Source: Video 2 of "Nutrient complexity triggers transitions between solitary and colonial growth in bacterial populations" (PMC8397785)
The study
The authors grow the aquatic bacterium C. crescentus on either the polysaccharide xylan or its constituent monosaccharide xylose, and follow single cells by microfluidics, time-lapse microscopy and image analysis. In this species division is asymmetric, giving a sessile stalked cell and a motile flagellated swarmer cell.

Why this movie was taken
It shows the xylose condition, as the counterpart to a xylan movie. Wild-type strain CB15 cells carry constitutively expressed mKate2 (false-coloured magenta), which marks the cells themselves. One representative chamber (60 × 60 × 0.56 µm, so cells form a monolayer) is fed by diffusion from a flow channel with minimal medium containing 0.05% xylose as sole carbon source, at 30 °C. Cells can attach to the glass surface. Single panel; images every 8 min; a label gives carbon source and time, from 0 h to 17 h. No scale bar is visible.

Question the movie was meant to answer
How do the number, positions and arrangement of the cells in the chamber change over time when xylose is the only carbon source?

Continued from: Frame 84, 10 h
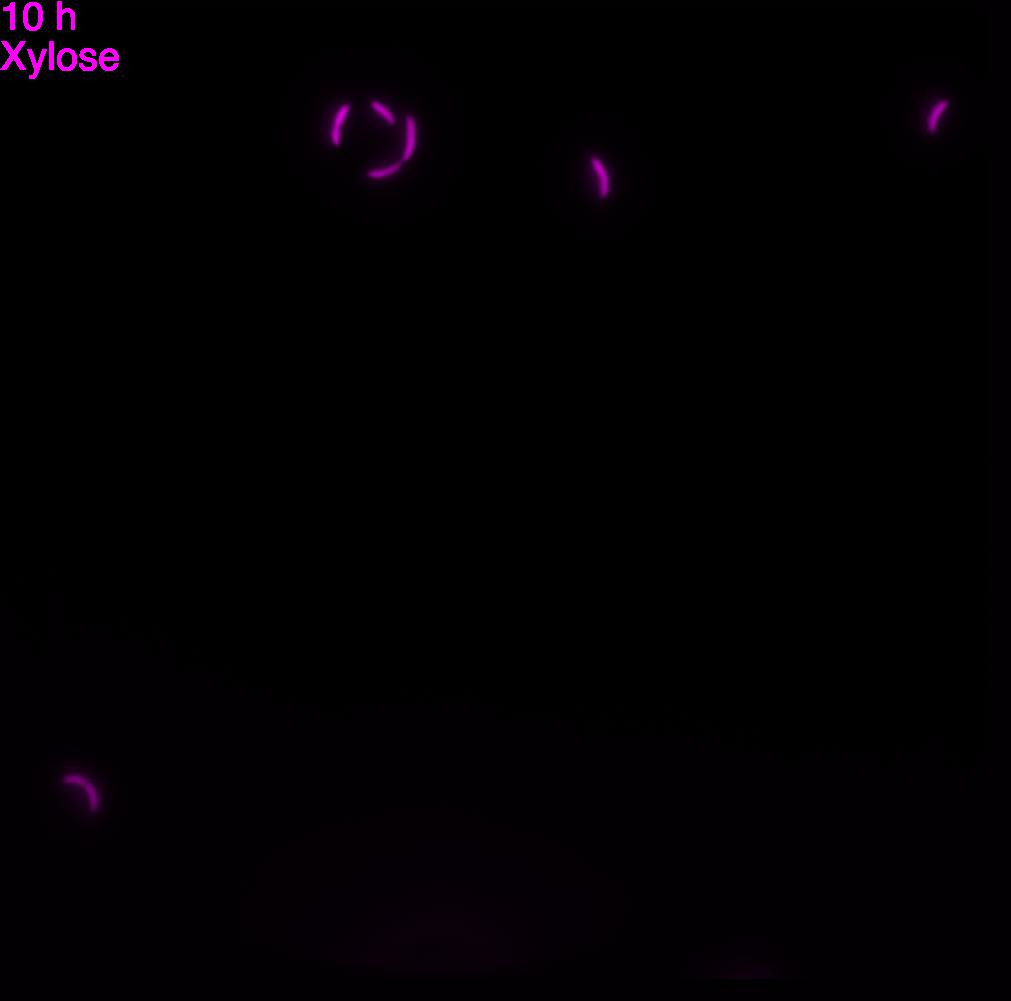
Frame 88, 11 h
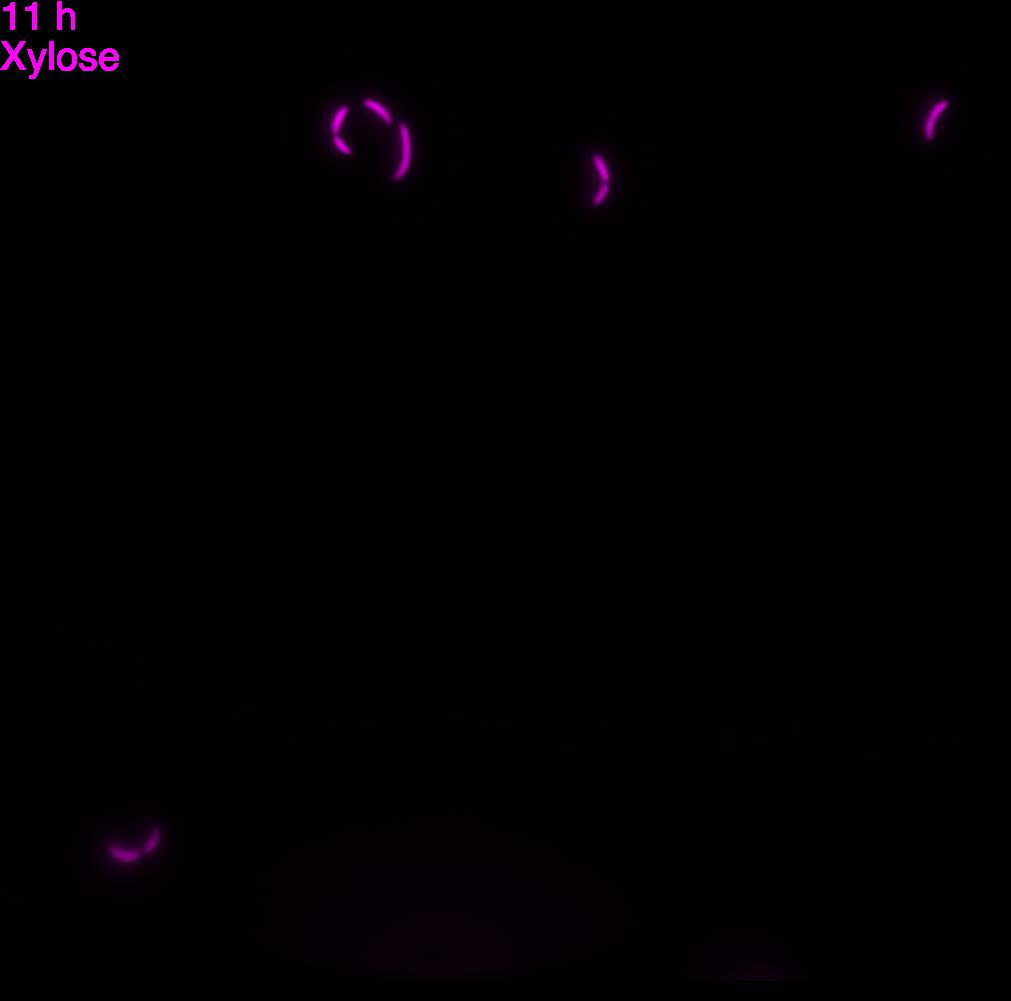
The newcomer is now growing: over about half an hour it has lengthened modestly while keeping its place beside the inner pair member. It may have started differentiating into a stalked cell, but neither a stalk nor DNA replication can be seen here. The chamber still holds six lineages.

The established cells keep dividing out of step. The inner pair member shed its free half, which did not settle, and its retained half has lengthened clearly. The outer pair member and near solitary cell have each pinched into two kinked halves still lying together, while one distant cell is still elongating.

The other distant cell divided as it swung around and shifted by roughly a cell length, its halves moving together. The pole of its longer half moved less than the free end, so it probably pivots on an unresolved stalk rather than directly at the cell pole; a slipped or detached holdfast is the alternative. Even attached cells may therefore not hold strictly fixed positions.

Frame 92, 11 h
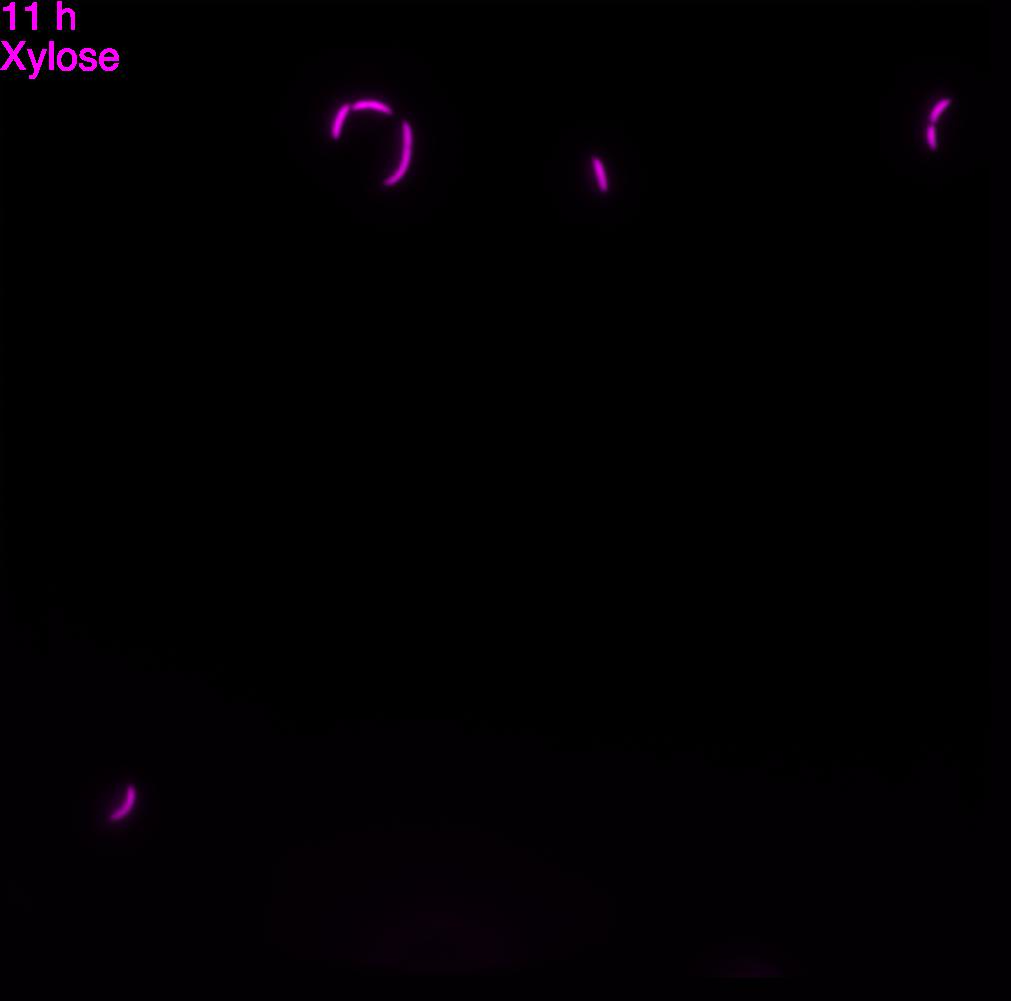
Three attached cells have released their daughters within about 16 minutes of one another, and none has settled. The outer pair member and near solitary cell lost their free halves between the same two frames; the swinging distant cell lost its shorter half one frame later. These pairs had already separated or nearly so, so the near coincidence is probably chance, though a pulse of flow could have helped.

The swinging cell blurred partway through, apparently moving during exposure. Once its shorter half had gone, the longer half came to rest with its lower pole back within about 1 µm of where that pole had been held before the swing began, and stayed there for two frames. Returning to the same spot favours a flexible tether, probably a stalk, over detachment or a slipped holdfast. From other work, the daughter's flagellum already turns in the minutes before separation [PMC9568603], so the departing half probably drove the swinging, which ended when it left.

The newcomer lengthened further, pivoting near its end beside the inner pair member, so it is feeding on xylose. The inner member also elongated, and the other distant cell constricted into two halves still together. Six lineages remain.

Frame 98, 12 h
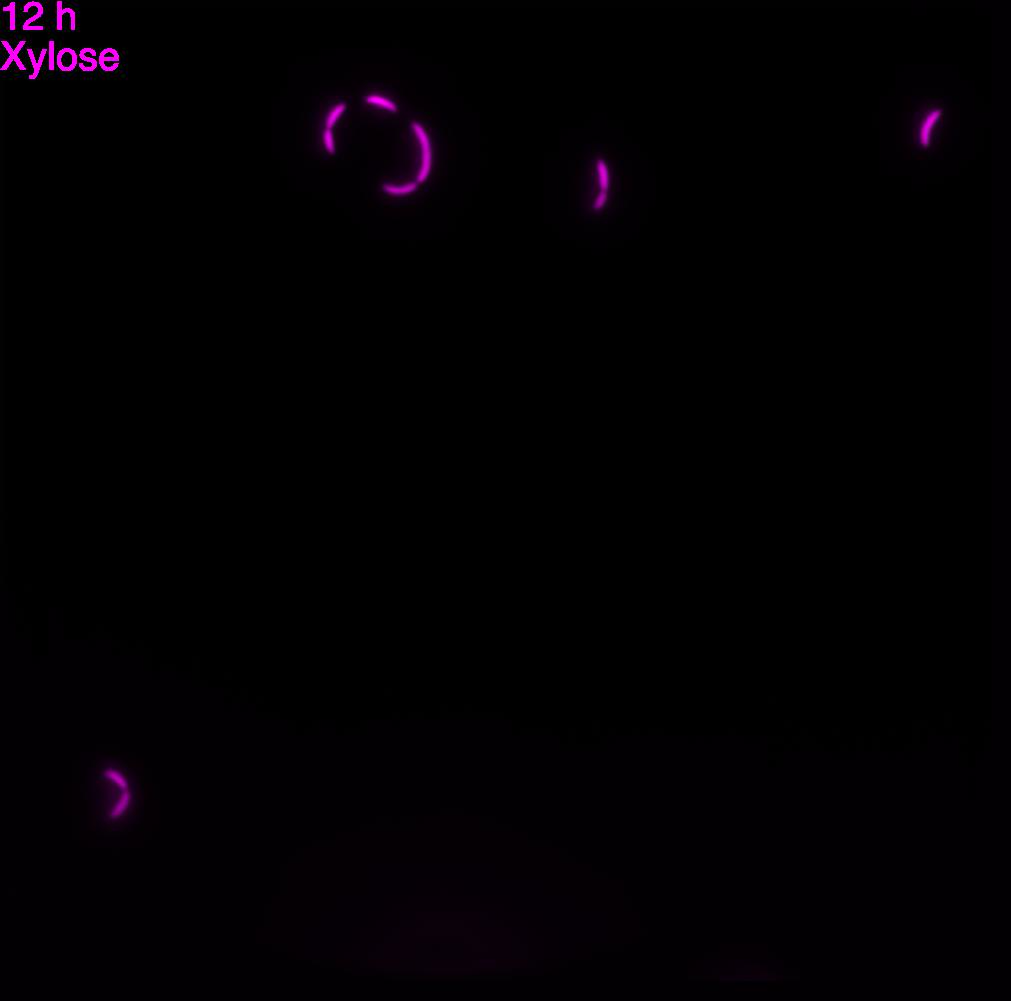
The newcomer's lineage has now reached its own first division, roughly two hours or slightly more after settling. It lies between the outer and inner members and has never crossed either, so it can be told apart: it pinched in two, lost the half nearest the outer member, and kept the half whose pole has stayed beside the inner member's. A first cycle longer than those of the established cells nearby fits a swarmer that had to become stalked first.

The inner pair member, now an unusually long curved cell, has cut off a terminal daughter only about half as long as the part that stayed, more lopsided than usual; probably its division was delayed while growth continued.

The nearer distant cell has released its half and is regrowing. The outer pair member, near solitary cell and swinging distant cell have each regrown and pinched again. The swinging cell kept one pole nearly still, which supports tethering over detachment.

Neither retained cell has gained a neighbour: the newcomer's released daughter did not settle, so six lineages remain. The settler added a surface-bound producer, yet its neighbourhood is not filling up.

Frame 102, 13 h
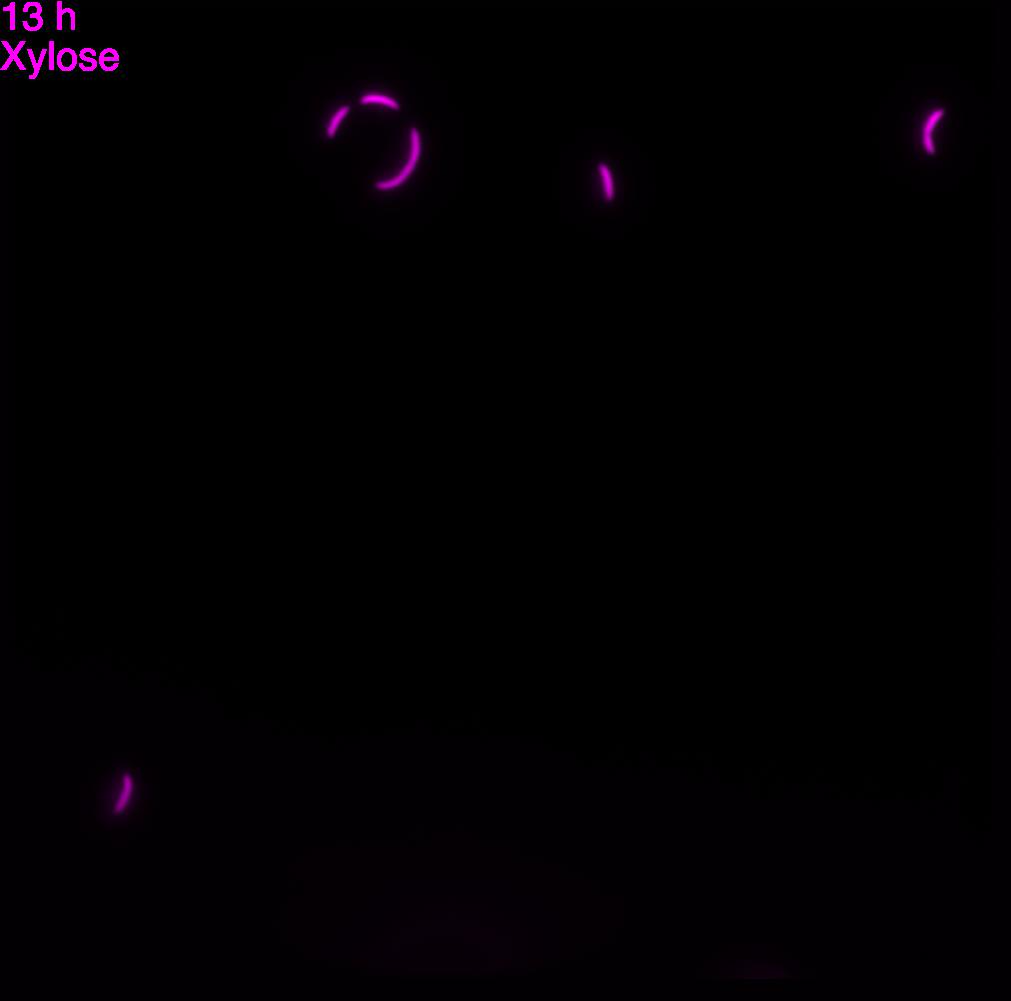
Four attached cells have each shed a daughter within about 24 minutes, and the chamber has caught one daughter in the act of leaving. The swinging distant cell and the long curved cell lost their free halves first, then the outer pair member, then the near solitary cell. In the very frame where that last half went missing, a faint mKate2 trail starts beside the near solitary cell, reaches the long cell of the group, turns sharply there and curves on across the chamber to a small bright end point. The trail is about 46 µm long and lies in a single exposure, so it is almost certainly the path of one cell, and its starting point makes the near solitary cell's daughter the clear source.

A drifting cell could not go so far in one exposure, since non-motile *Caulobacter* diffuse at much less than 1 µm/s [PMC4302598], whereas swarmers swim at about 40–60 µm/s [PMC9568603]. The turn and the undisturbed neighbours argue against a pulse of flow. This is the best evidence so far that the missing free halves are swimming swarmers.

The retained cells restart growth: the nearer distant cell has lengthened and bent, and the top cell of the group has elongated. The long curved cell is longer still, with no clear constriction, so its division still seems to lag behind its growth. Nothing settled; six lineages remain.

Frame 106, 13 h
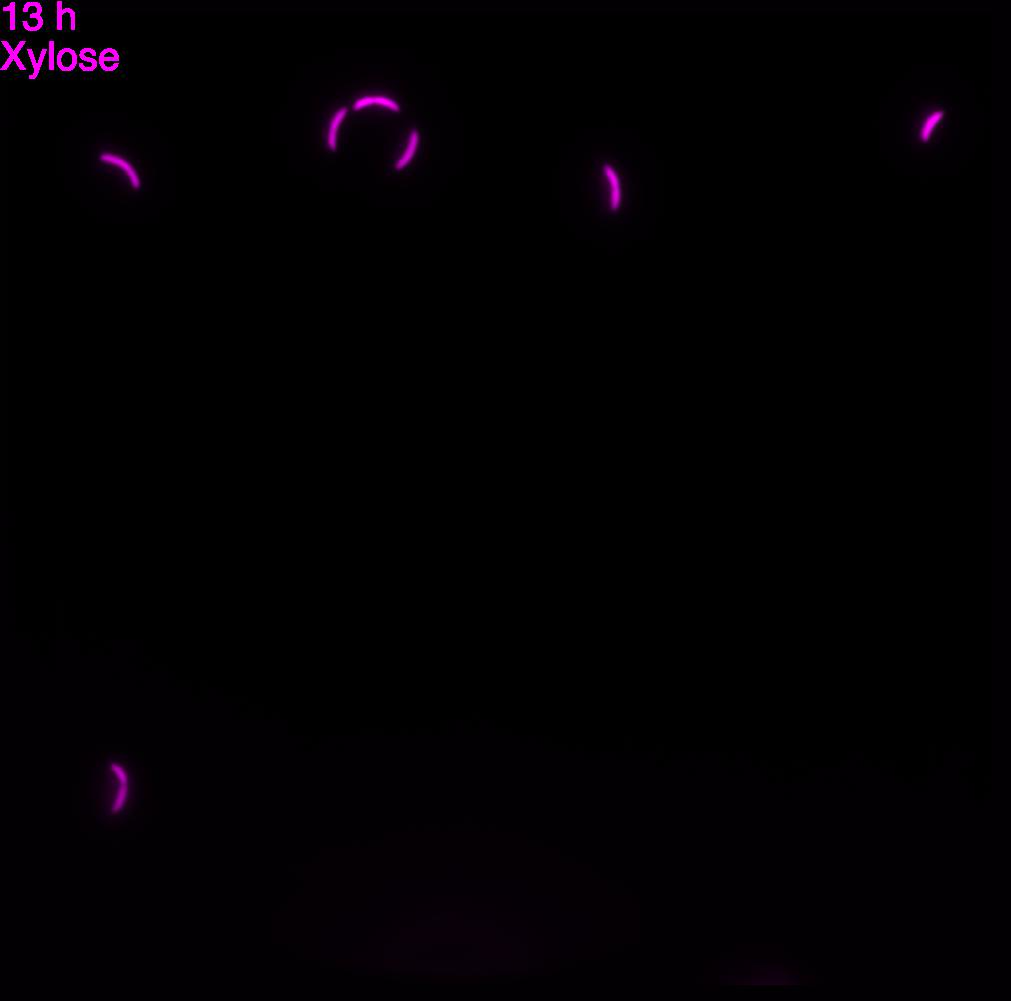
The long curved cell has finally divided, and its daughter is the first that can probably be followed as it leaves. The cell pinched and separated; one frame later its free half was gone and a curved cell of matching length lay against the opposite side of the group. By the next frame that cell had probably moved about 13 µm further, into empty chamber. The nearer distant cell also lost its free half in that last step, but that half looks too short to be the traveller.

The traveller is sharp in both frames. From other work, swarmers swim tens of micrometres per second, so it has probably drifted, or swum between brief surface contacts. It has yet to show that it has settled. It is at least as long as its retained sister, unlike the usual shorter swarmer, so the delayed division probably misplaced the septum.

The remaining attached cells lengthened, and the swinging distant cell is constricting again.

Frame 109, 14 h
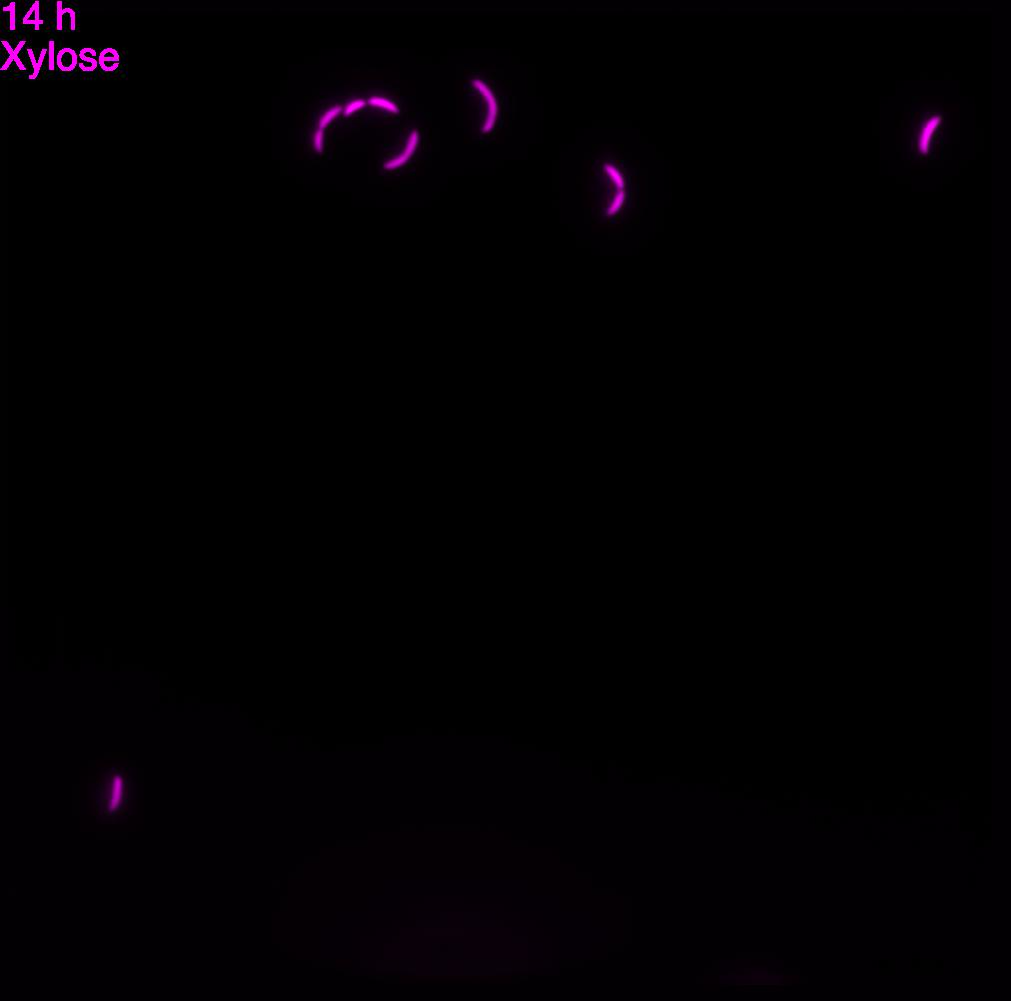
The probable traveller has reversed course and seems to be settling, which would make it the second newcomer. It vanished from its stop in the empty chamber, and by the next frame a curved cell of matching length lay about 22 µm back, between the group and the near solitary cell. No other attached cell had lost a half in that step, although an unseen visitor remains possible. It then stayed about 16 minutes, turning slightly with one end nearly fixed. Doubling back makes steady drift unlikely. Swimming followed by holdfast attachment would explain it, but an unattached cell could perhaps also diffuse that far in 8 minutes. If it holds, the chamber has seven lineages.

The attached cells keep cycling. The swinging distant cell finished separating and lost its free half. The top group cell has split into two halves still together, its left neighbour has pinched off-centre, and the near solitary cell is deeply constricted. The third group member and nearer distant cell lengthened, so xylose still supports growth while most daughters leave.

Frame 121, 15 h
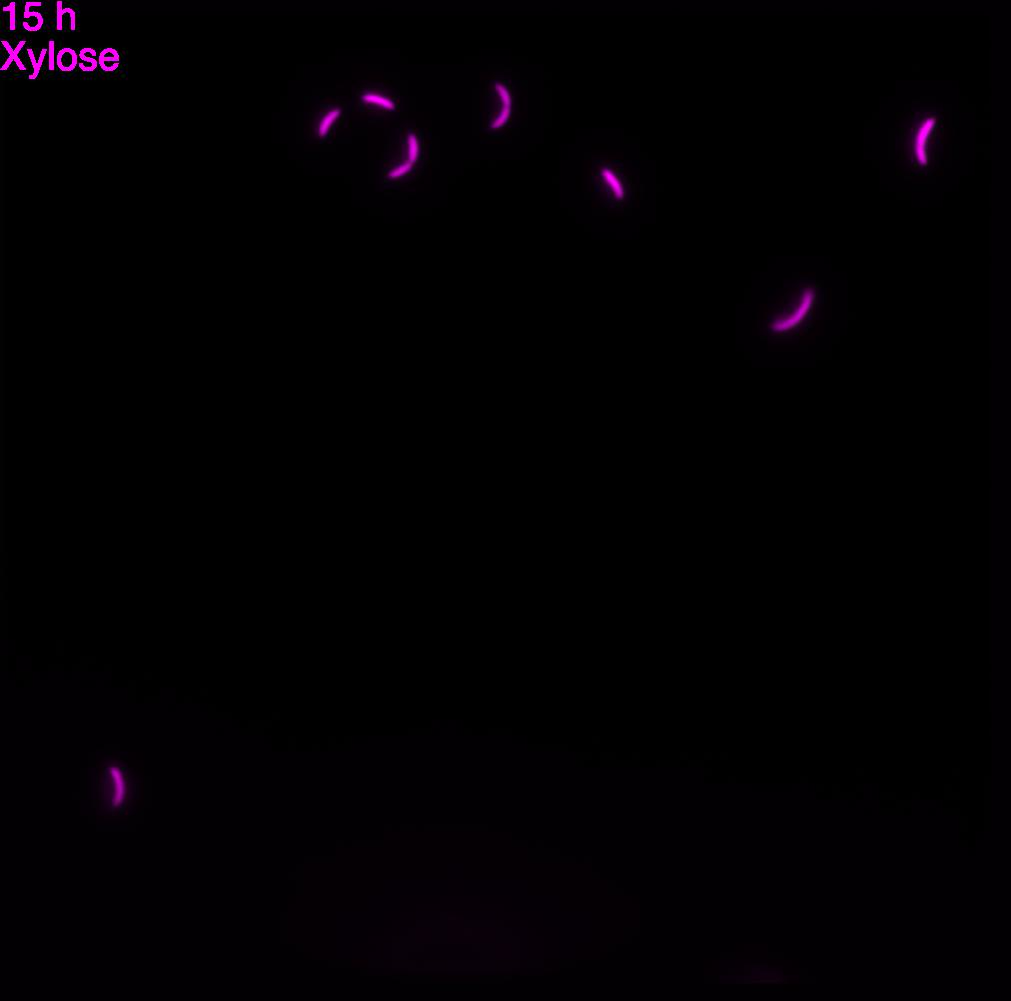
The second newcomer is now an attached, dividing cell, confirming seven surface lineages. It lengthened unusually far while its lower pole stayed nearly fixed, then pinched and lost its opposite half. The retained half already has a second constriction, so this long cell was probably growing faster than it placed septa. It divided little more than an hour after settling, sooner than the first newcomer, so a long swarmer-like pause before growth is unlikely.

A long curved cell now lies in open space beyond the near solitary cell. Its length best matches the newcomer's lost half; the other recently missing halves look too short. Whether it has attached is unknown.

The top group cell, its left neighbour and the near solitary cell each released twice in roughly an hour and a half; the third group member and both distant cells released once. The third member is pinched again. Xylose therefore still supports rapid growth, while nearly all daughters leave.

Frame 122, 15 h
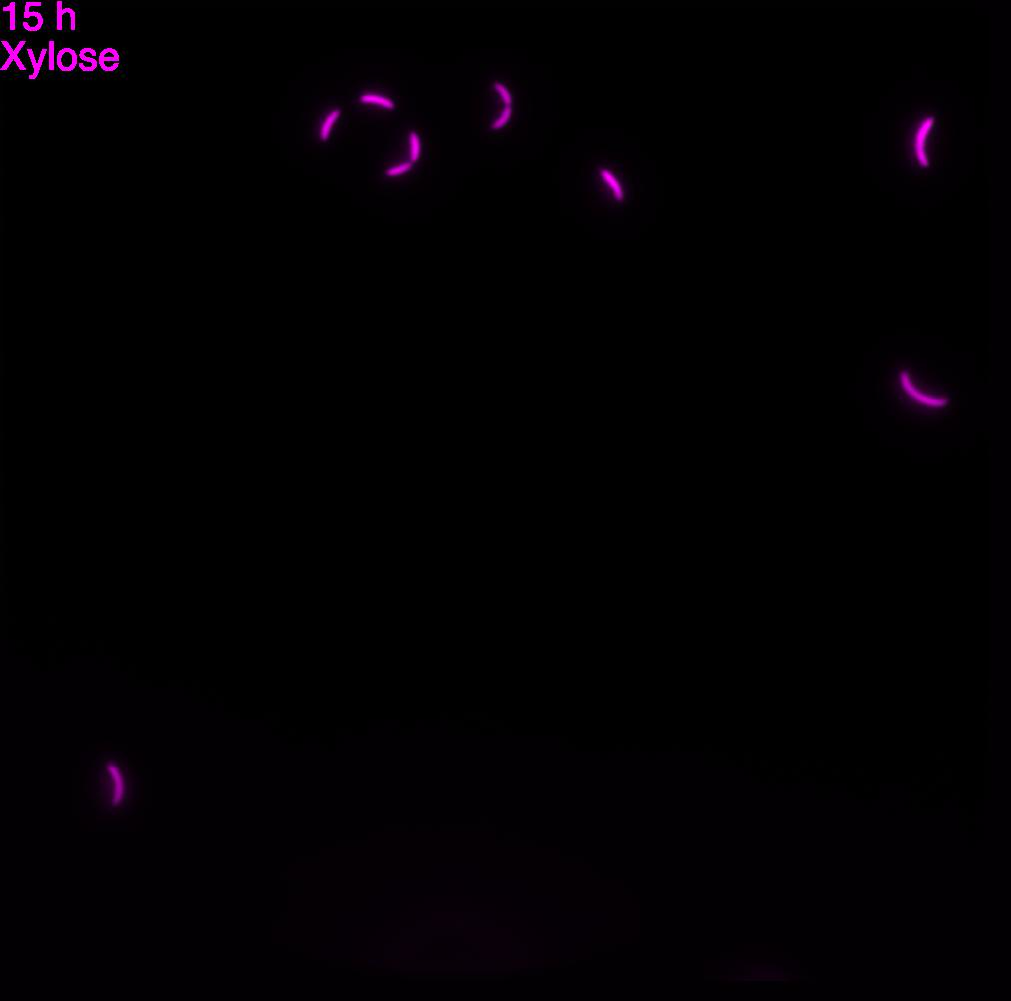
The long curved cell beyond the near solitary cell was not held where it last lay: over this interval of about 8 minutes, a cell of the same length and curvature moved roughly 9 µm farther from the second newcomer and rotated. It remains sharply imaged, so it was nearly still during the exposure. It may pause between swims, but Brownian motion alone could probably carry an unattached cell this far in that time, even if the shallow chamber slows it. Whether it has now attached at its new place cannot be told from one frame.

The seven surface lineages hold their places. The second newcomer and the third group member now show clearer gaps between their halves, so both are separated or nearly so, with the free halves still alongside. The others lengthened slightly at most. Xylose therefore keeps supporting division, while this candidate eighth resident has yet to show that it can stay.

